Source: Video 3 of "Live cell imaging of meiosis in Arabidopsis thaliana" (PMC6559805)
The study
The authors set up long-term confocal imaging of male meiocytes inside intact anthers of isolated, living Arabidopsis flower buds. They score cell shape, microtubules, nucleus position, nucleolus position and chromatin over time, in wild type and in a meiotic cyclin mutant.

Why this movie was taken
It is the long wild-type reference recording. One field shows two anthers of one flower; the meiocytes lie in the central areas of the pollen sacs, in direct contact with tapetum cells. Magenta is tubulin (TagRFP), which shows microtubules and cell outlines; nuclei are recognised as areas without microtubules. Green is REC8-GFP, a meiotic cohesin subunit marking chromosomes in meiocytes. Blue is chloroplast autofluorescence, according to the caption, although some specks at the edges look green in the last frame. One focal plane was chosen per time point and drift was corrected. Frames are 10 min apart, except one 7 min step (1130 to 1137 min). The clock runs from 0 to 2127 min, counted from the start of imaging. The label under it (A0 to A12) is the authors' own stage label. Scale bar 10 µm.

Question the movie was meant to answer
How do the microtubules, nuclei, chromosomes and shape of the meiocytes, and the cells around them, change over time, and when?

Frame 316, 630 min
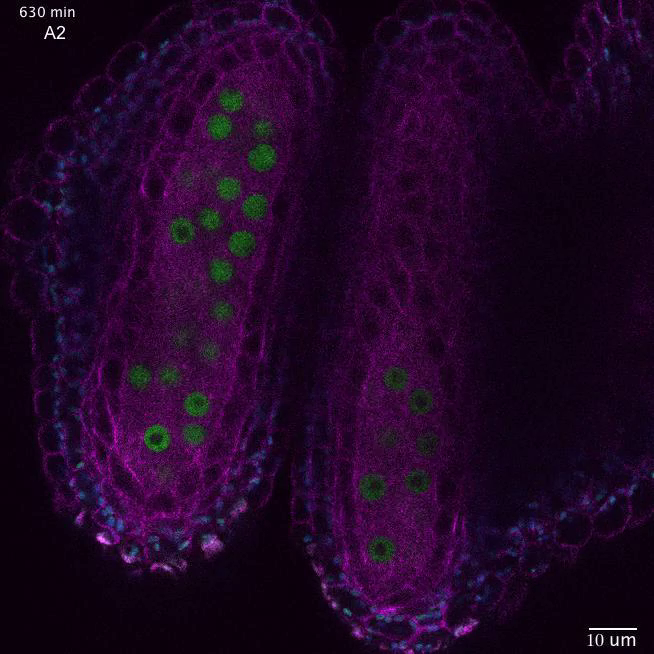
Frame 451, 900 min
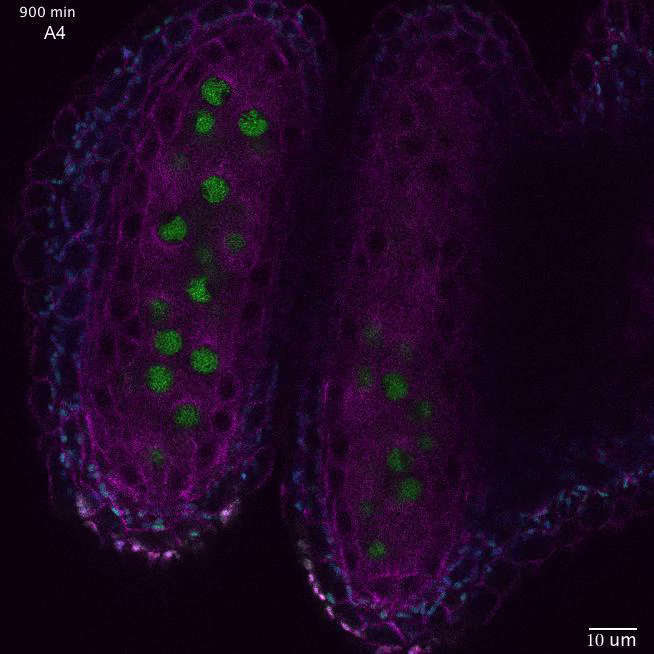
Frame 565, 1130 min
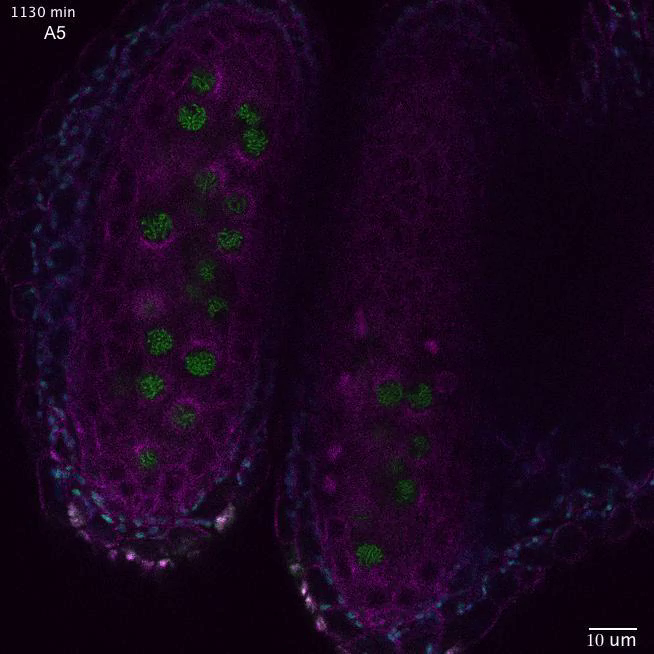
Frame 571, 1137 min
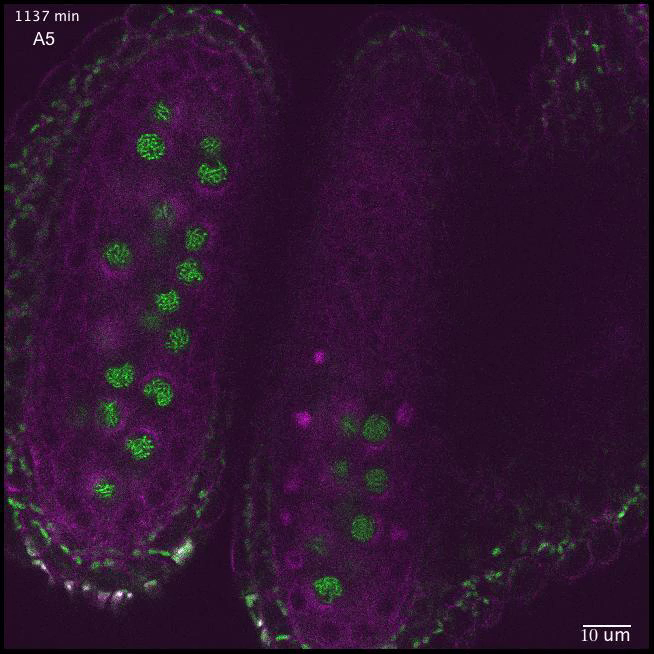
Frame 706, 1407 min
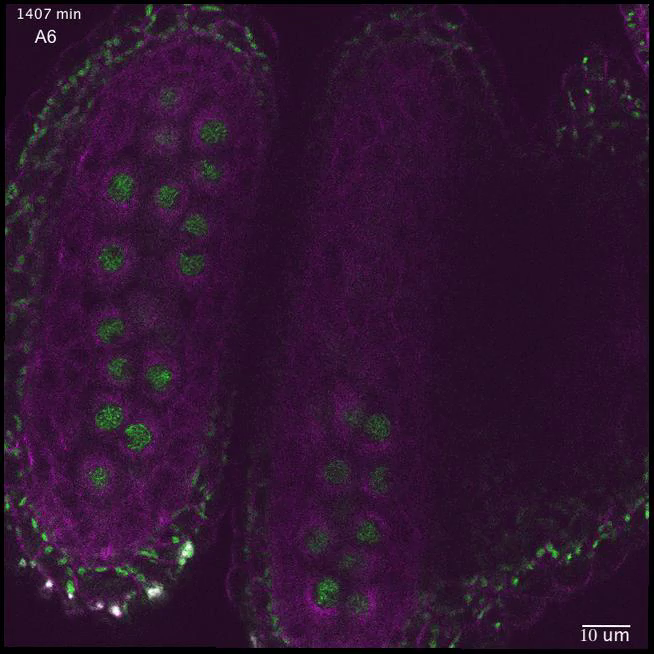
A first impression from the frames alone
Tapetal mitosis sweeps along each anther as an ordered wave beside almost stationary prophase meiocytes. Seen: compact, REC8-free tubulin bodies appear at the upper end of the first anther (1030 min) and later lie on its other flank and base (1090 min). In the second anther they sit mid-length at 1090 min and near the base by 1130 to 1147 min. Meiocyte nuclei hardly change meanwhile. Known: Arabidopsis tapetal cells become binucleate around zygotene to pachytene. Inference: a spreading or graded cue times nurse-cell mitosis. The background mentions tapetum only as a neighbour of the meiocytes, not its spatial order.

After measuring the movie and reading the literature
Nurse-cell divisions sweep along one anther
In one living Arabidopsis flower, the cells that nourish the future pollen divided their nuclei in a front that ran the length of one anther in about two hours; in the neighbouring anther the divisions were also grouped in space and time but did not form a single sweep.

Missing first: the claim needs z-stacks, more wild-type flowers and a perturbation. None was available. What follows is one flower, two anthers, one plane.

The tapetum is the layer of nurse cells around the meiocytes. Its cells become binucleate during zygotene to pachytene (established). The first reader saw these divisions sweep along each anther. That holds as a measured sweep in 1 of 2 anthers.

From about 1000 min tapetal cells show a tubulin ring, a spindle, then a pair of bodies. They carry no REC8, so they are not meiocytes. In the second anther, mitoses sit at 26 um from the top at 1040-1060 min, 80 um at 1120-1140 and 119 um at 1160-1180. Position and time correlate at 0.89 (31 tracks, p=0.0002), about 0.7 um/min, and in each half separately. Including three early bodies at its lower edge lowers this to 0.56.

The first anther shows no sweep from the top (rho 0.00, n=27). Time rises with distance from the nearest end (0.45, p=0.023), and the lower left side and right flank run upward from the base (n=10 each, p=0.033 and 0.011). But the upper left part (n=6, p=0.18), the left side against nearest end (p=0.10) and the whole right side (p=0.13) are not significant, and the cuts were post hoc. Neighbours divide close together in time in both anthers (p=0.0008 and 0.0002), although counting split spindles twice makes these values too small.

A moving focal plane is unlikely: cells pass through stages in place, and the first anther's right flank runs upward while the second-anther front runs downward. It is not excluded: the second sac is tilted and the plane correlation dips at 1050 min.

The tam movie looks ordered only by eye; its measurement was negative (p=0.94). Videos 2 and 5 cannot test it.

By eye, meiosis I spindles form across the first sac within 10-20 min, but prophase stage was not measured against position. The second anther lags in both tissues. Whether a graded clock or a relayed signal sets the order is untested; I favour the clock.

The source paper names the division window in this movie and its weak link to meiotic stage, without spatial order in the text, Fig 2, Fig 3 and form read; Fig 5 and others stayed unopened. The nearest paper calls a later tapetal division asynchronous and reports a 4 min meiotic gradient. New is the ordered front in the earlier division, in one anther.

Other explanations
(a) Focal plane moving through the sac: about 10%. Against: layout of meiocytes persists, single cells pass through mitotic stages, opposite directions at one time. For: correlation dip at 1050 min, plane chosen per time point, and the upper second anther is seen through its wall but the lower part in section. Decisive test (z-stack) cannot be run.
(b) Random asynchronous division: about 2% for the second anther, about 10% for the first (double counting inflates the neighbour test).
(c) Tapetum follows a gradient in the meiocytes: about 15%. By eye meiosis I spindles form across the first sac within about 10-20 min, against 80-150 min for tapetal mitosis; position of meiocyte stage in prophase was not measured, so this is not excluded. The second anther lags in both tissues (tapetum median 1100 against 1050 min; metaphase I about 1777-1817 against 1727-1767 min by eye), so timing is shared per anther.
(d) Imaging stress: under 5%; stage agrees with fixed material.
(e) Meiocyte tubulin clumps: rejected in wild type; possible for late bodies in tam.

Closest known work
Nearest opened: PMC7012603, light-sheet Arabidopsis: later restitution mitosis of already binucleate tapetum, called asynchronous over about 4 h at diplotene, and a 4 min base-to-tip gradient of meiotic chromosome segregation. New here: an ordered front in the earlier tapetal division, in one anther. PMC6559805 (source, opened): same divisions and time window, no spatial order. PMC4203904 (opened): fixed material, 'relatively synchronous' tapetal mitosis at zygotene/pachytene and all-or-none EdU labelling; no position. PMC10114112 (passages): tapetum symplastically isolated from meiocytes and outer layers from meiosis onward; not about mitosis. PMC7902515: abstract only. Older non-open cytology could not be searched.

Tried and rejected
A top-to-base sweep in both anthers: rejected, first anther rho 0.00. Early polygon masks cut off the upper left tapetum of the first anther; widened and repeated. Time-median detector: too insensitive, no trend (rho -0.09 first, 0.18 second anther, uncleaned). Whole-movie blob counts: too noisy to locate the event. Two automatic scorings of tam failed, leaving only inspection by eye.

